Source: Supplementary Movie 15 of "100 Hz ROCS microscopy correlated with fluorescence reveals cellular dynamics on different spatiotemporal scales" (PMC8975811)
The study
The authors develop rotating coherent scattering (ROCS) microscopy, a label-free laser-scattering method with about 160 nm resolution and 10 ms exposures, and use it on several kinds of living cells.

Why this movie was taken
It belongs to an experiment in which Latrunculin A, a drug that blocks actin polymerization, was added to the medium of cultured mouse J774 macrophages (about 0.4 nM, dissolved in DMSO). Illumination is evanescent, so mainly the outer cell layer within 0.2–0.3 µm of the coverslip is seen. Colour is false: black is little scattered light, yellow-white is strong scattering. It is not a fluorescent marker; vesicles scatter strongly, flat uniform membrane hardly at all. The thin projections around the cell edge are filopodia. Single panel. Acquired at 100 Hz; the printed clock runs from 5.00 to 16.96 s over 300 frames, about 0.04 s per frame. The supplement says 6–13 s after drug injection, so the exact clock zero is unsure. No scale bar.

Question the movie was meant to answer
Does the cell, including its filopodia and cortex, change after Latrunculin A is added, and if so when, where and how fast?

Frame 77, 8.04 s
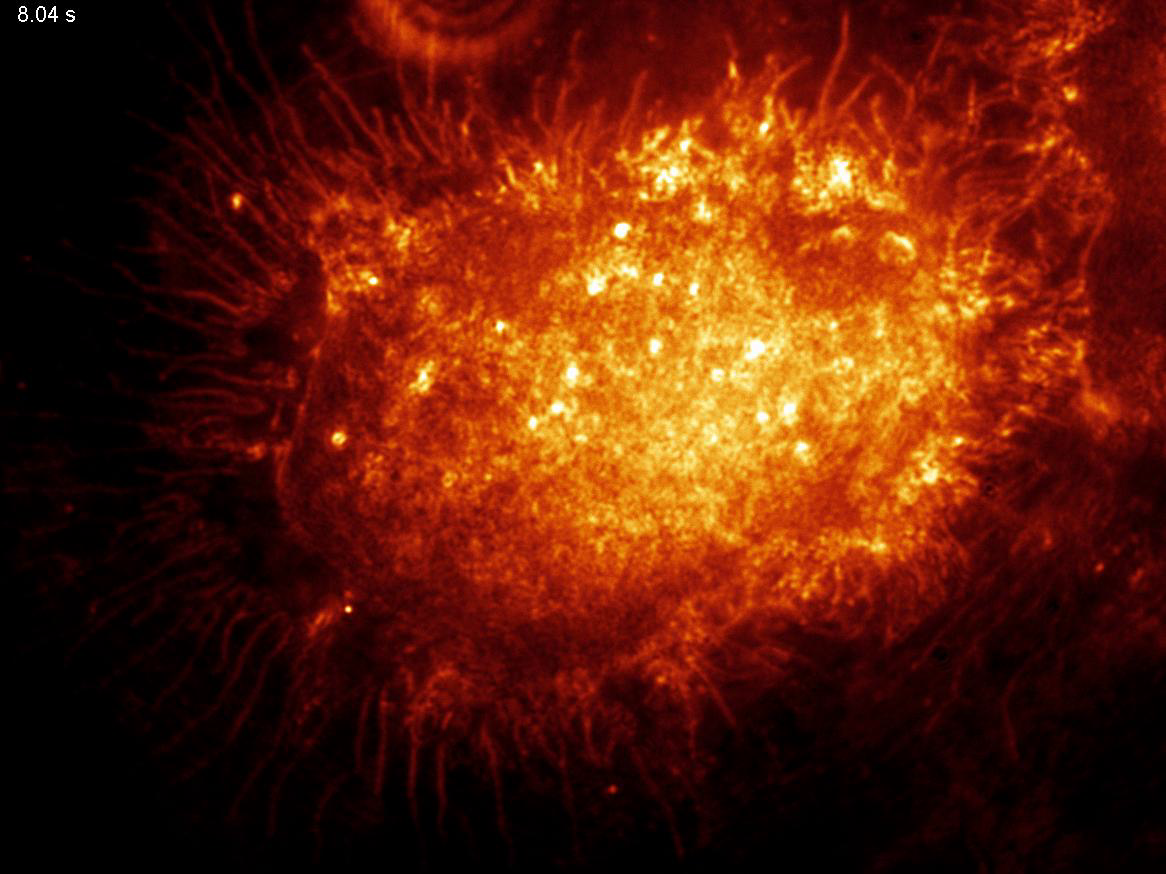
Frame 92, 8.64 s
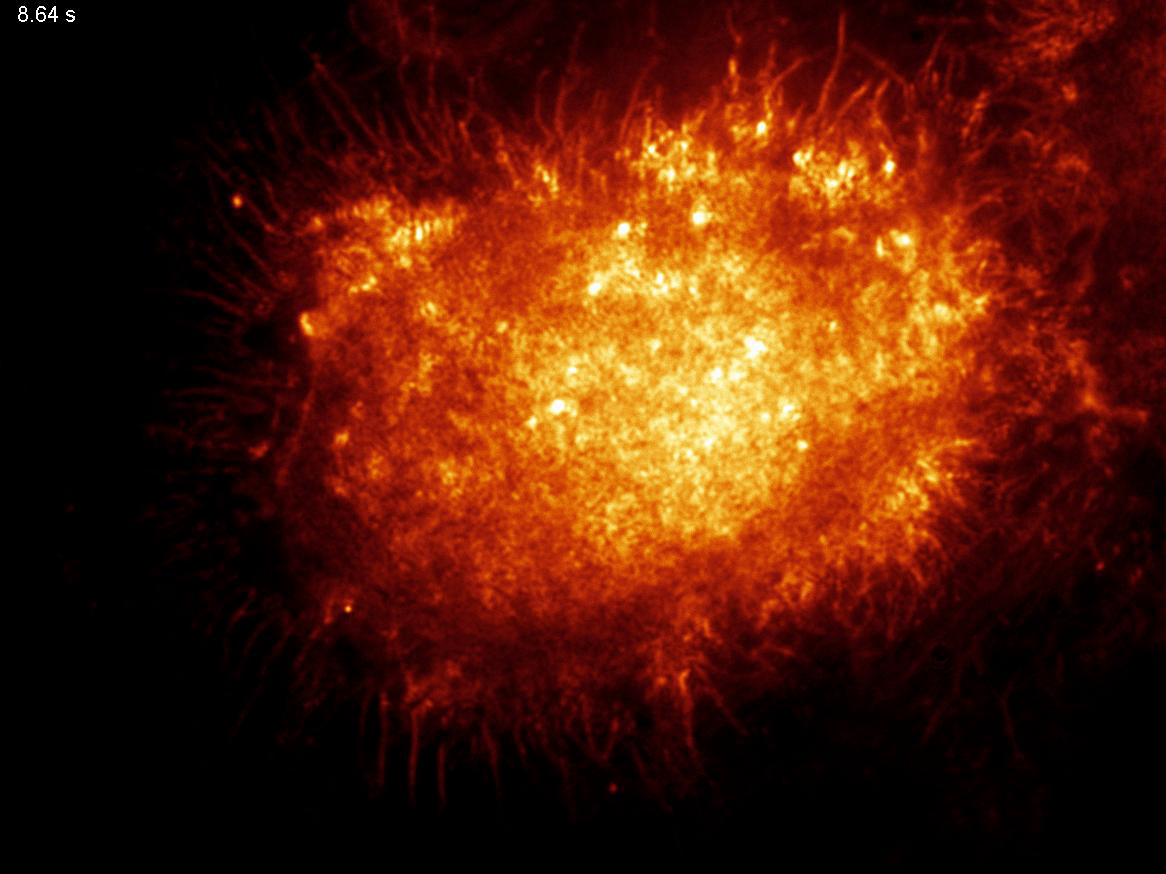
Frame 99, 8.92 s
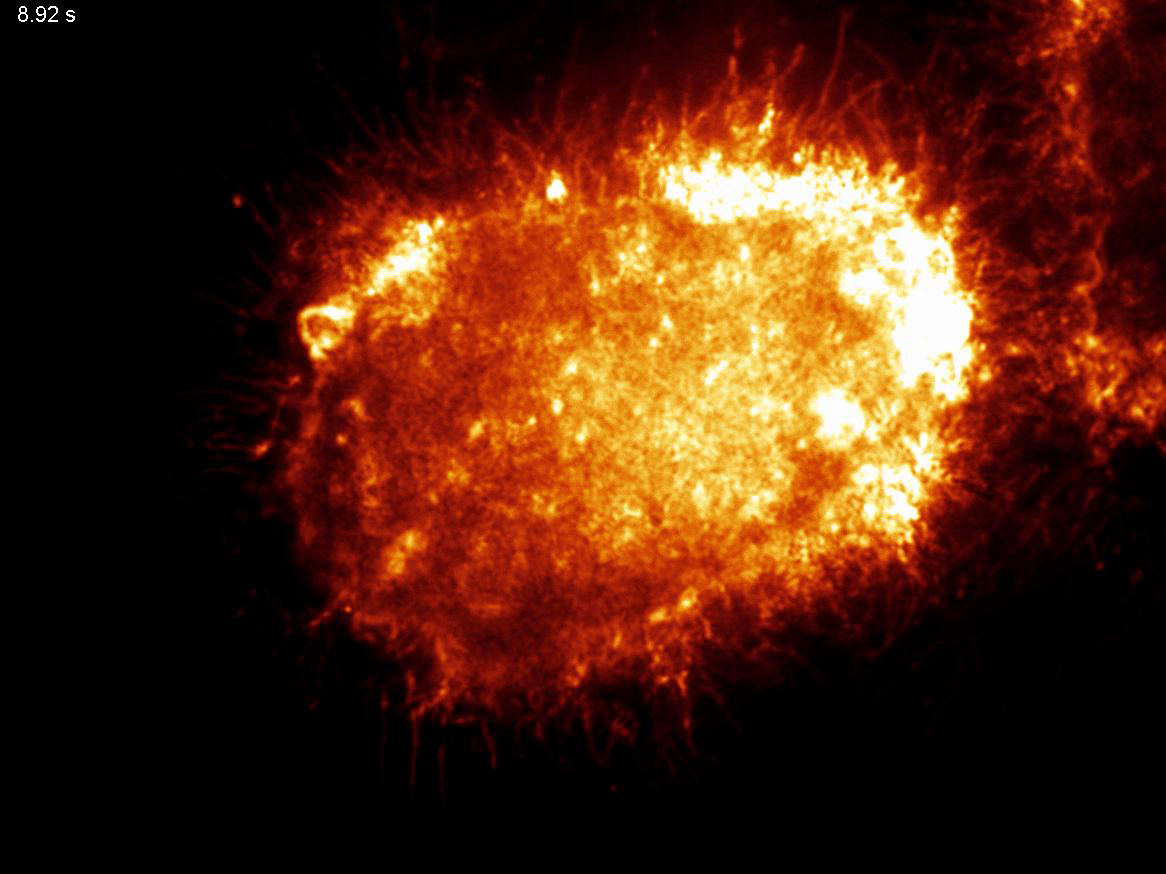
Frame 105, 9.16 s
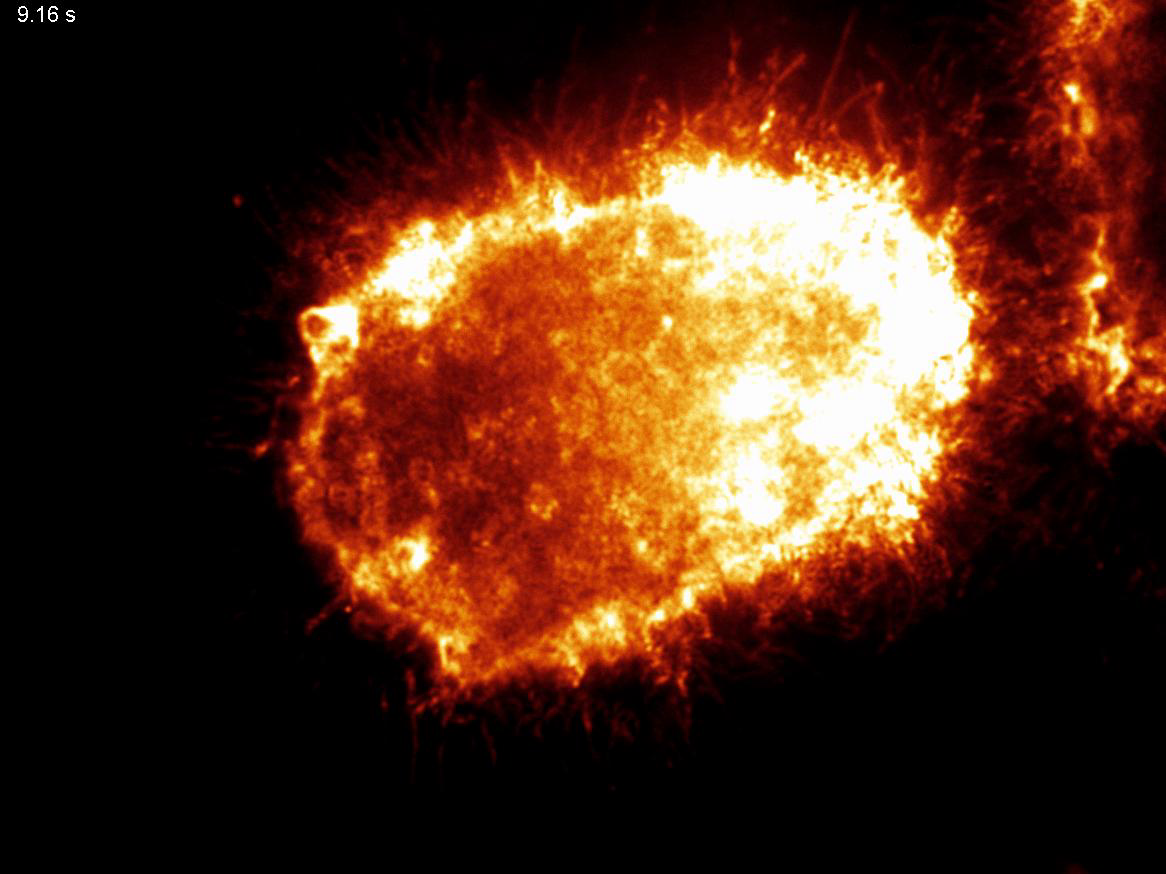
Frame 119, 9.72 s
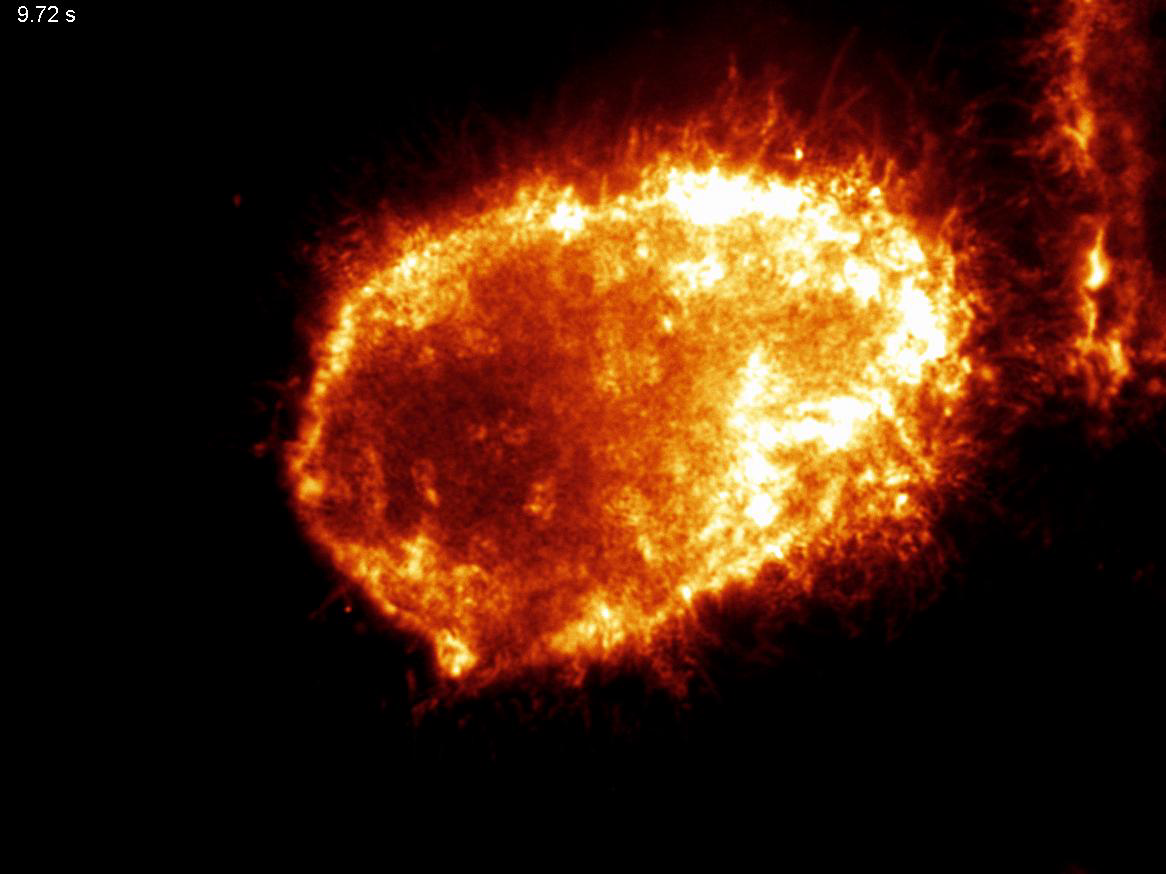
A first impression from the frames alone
A possible precursor before the abrupt onset: the interior changes while the filopodia are still present. Seen: by 8.40 s, before the filopodia fade, the chain of bright bodies near the upper cell body and the central trio look dimmer or rearranged compared with 8.04 s. The basal texture looks smoother, and the notes record slight filopodial brightening from about 8.28 s. Inference: the disturbance may start as a small height, pressure or optical-phase change under the cell body, before the peripheral collapse of contrast. The order matters because drug arriving from the medium would be expected at exposed filopodia first, whereas a pressure, focus or index change could show anywhere.

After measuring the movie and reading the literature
Whole picture shifts just before the cell reacts
In this one recording, about a quarter of a second before the macrophage's dramatic reaction, the cell, its filopodia, the neighbouring cell and an off-cell diffraction ring all change together within about 30 ms, which fits a small optical or mechanical jolt better than a response that begins under the cell body.

What is missing comes first: the cause of this step cannot be tested here. There is one recording, no focus series, no calibrated bead, and the DMSO-only movie proved too insensitive to serve as a control: a synthetic shrink of the size seen would be lost in its noise.

The first reader thought the macrophage's underside changed before its filopodia. Something does precede the main event. Between 8.2 and 8.36 s the picture makes a small step, holds for about 0.1 s, and then the large change begins at about 8.5 s. None of 62 earlier windows reaches its size (21.1 against at most 13.6). Of 29 vesicle groups 6 dim by more than 10% and none brightens that much. Basal texture loses about 10% of its fine contrast. Left and top filopodia brighten and become 40-50% crisper, while bottom ones dim and right ones hardly change.

The proposed order does not hold. In Movie 14, the same recording at 10 ms, all nine regions reach half of their change at 8.28-8.31 s: vesicles, interior, rim, four filopodial groups, the neighbour and an off-cell ring. By stricter early thresholds the interior leads filopodia by one to two frames, but the neighbour leads equally. With filopodia masked out, the ring still changes about 3.5 times more than in any earlier window.

The geometry also suggests the instrument. The image shrinks isotropically by about 0.1%, without rotation, at frames 82-85; an artificial shrink of that size is recovered by the same method. Blocks outside the main body give the same value, though most contain filopodia. Right-edge structures move towards the imaged cell, not towards the neighbour. A small step in focus, tilt, coverslip height or illumination explains this best. Lateral displacement from defocus is known under oblique illumination (PMC11831467), but not calibrated for ROCS. Specks respond unequally, the convergence point lies near the cell, and the ring does not simply change radius, so a real tiny movement of the cells remains possible.

The text, Fig. 3, Fig. S7 and the other supplements read do not describe the step. The 8.54 s frame, which the paper reads as filopodia-tip dynamics, also contains a jump in the ring and interior, though not in three filopodial groups; in Movie 12 the mean falls 2-4 times as much in that frame as in most neighbours, so a dropped frame is possible. None of this shows that the later collapse is an artefact. It means only that, in this recording, orders of tens of milliseconds should not be read as drug biology without a focus fiducial.

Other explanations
1. Disturbance starting under the cell body: about 4%. For: interior leads filopodia by 1-2 frames at 20% change and by two movie frames at 4 sd. Against: the neighbour leads equally, half-times agree, the off-cell ring takes part.
2. Real contraction or height change of the cells: about 10%. For: inward displacement to about 1 px, convergence near the cell, no reversal on the plateau; most off-body blocks carry filopodia. Against: the masked ring changes 3.5 times more than in any earlier window; right-edge blocks (n=22) move towards the imaged cell, not the neighbour (median dx -0.55 px); isotropy.
3. Refractive-index front from the DMSO plume: about 8%, partly overlapping the optical class. For: two stages, seconds after addition. Against: half-times across the field agree within about 30 ms, no sweep. The DMSO-only movie does not decide it.
4. Ordinary vesicle fluctuation: <1%; 0 of 62 earlier windows reaches the step.
5. Display rescaling, duplicates or a splice: <3% for the step. No duplicates; the step is gradual over about 0.1 s at 100 Hz; opposite signs and a shrink do not come from rescaling.

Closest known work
PMC8975811 (opened; source): same recording and main event; the preceding step is not described in what was read. Nearest opened paper on the principle, PMC11831467: under paired oblique illumination, defocus gives a lateral image shift proportional to axial position. Same: displacement reports axial movement. Different: bright field, paired angles, translation; no rotating beam, no shrink, no drug addition. PMC4964612 (opened, passages): original ROCS method on J774 cells; no injection jolt in the passages read. Seen as abstracts only: PMC6750930, PMC8185113. Left as new: only the measurement that this recording contains a field-wide step before the reported reaction, a technical point about one movie.

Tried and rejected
Corrected in this check: the DMSO-only half of Movie 16 was first counted against rivals; a sensitivity test shows that it cannot detect a 0.1% shrink, so it is withdrawn. The 8.54 s jump was first called field-wide; it is absent from three filopodial regions and is now narrowed. 'Filopodia sharpen' is narrowed to the left and top. Also tried: whole-cell registration, which shows almost no shift (<=0.16 px) because displacements cancel; variance of Movie 14 differences, too noisy for order; the control template in a check gave no half-times, so no false-positive rate for that method was measured; scale fit in Movie 16, too noisy (sd 0.07-0.08); fits after frame 88, not interpreted.

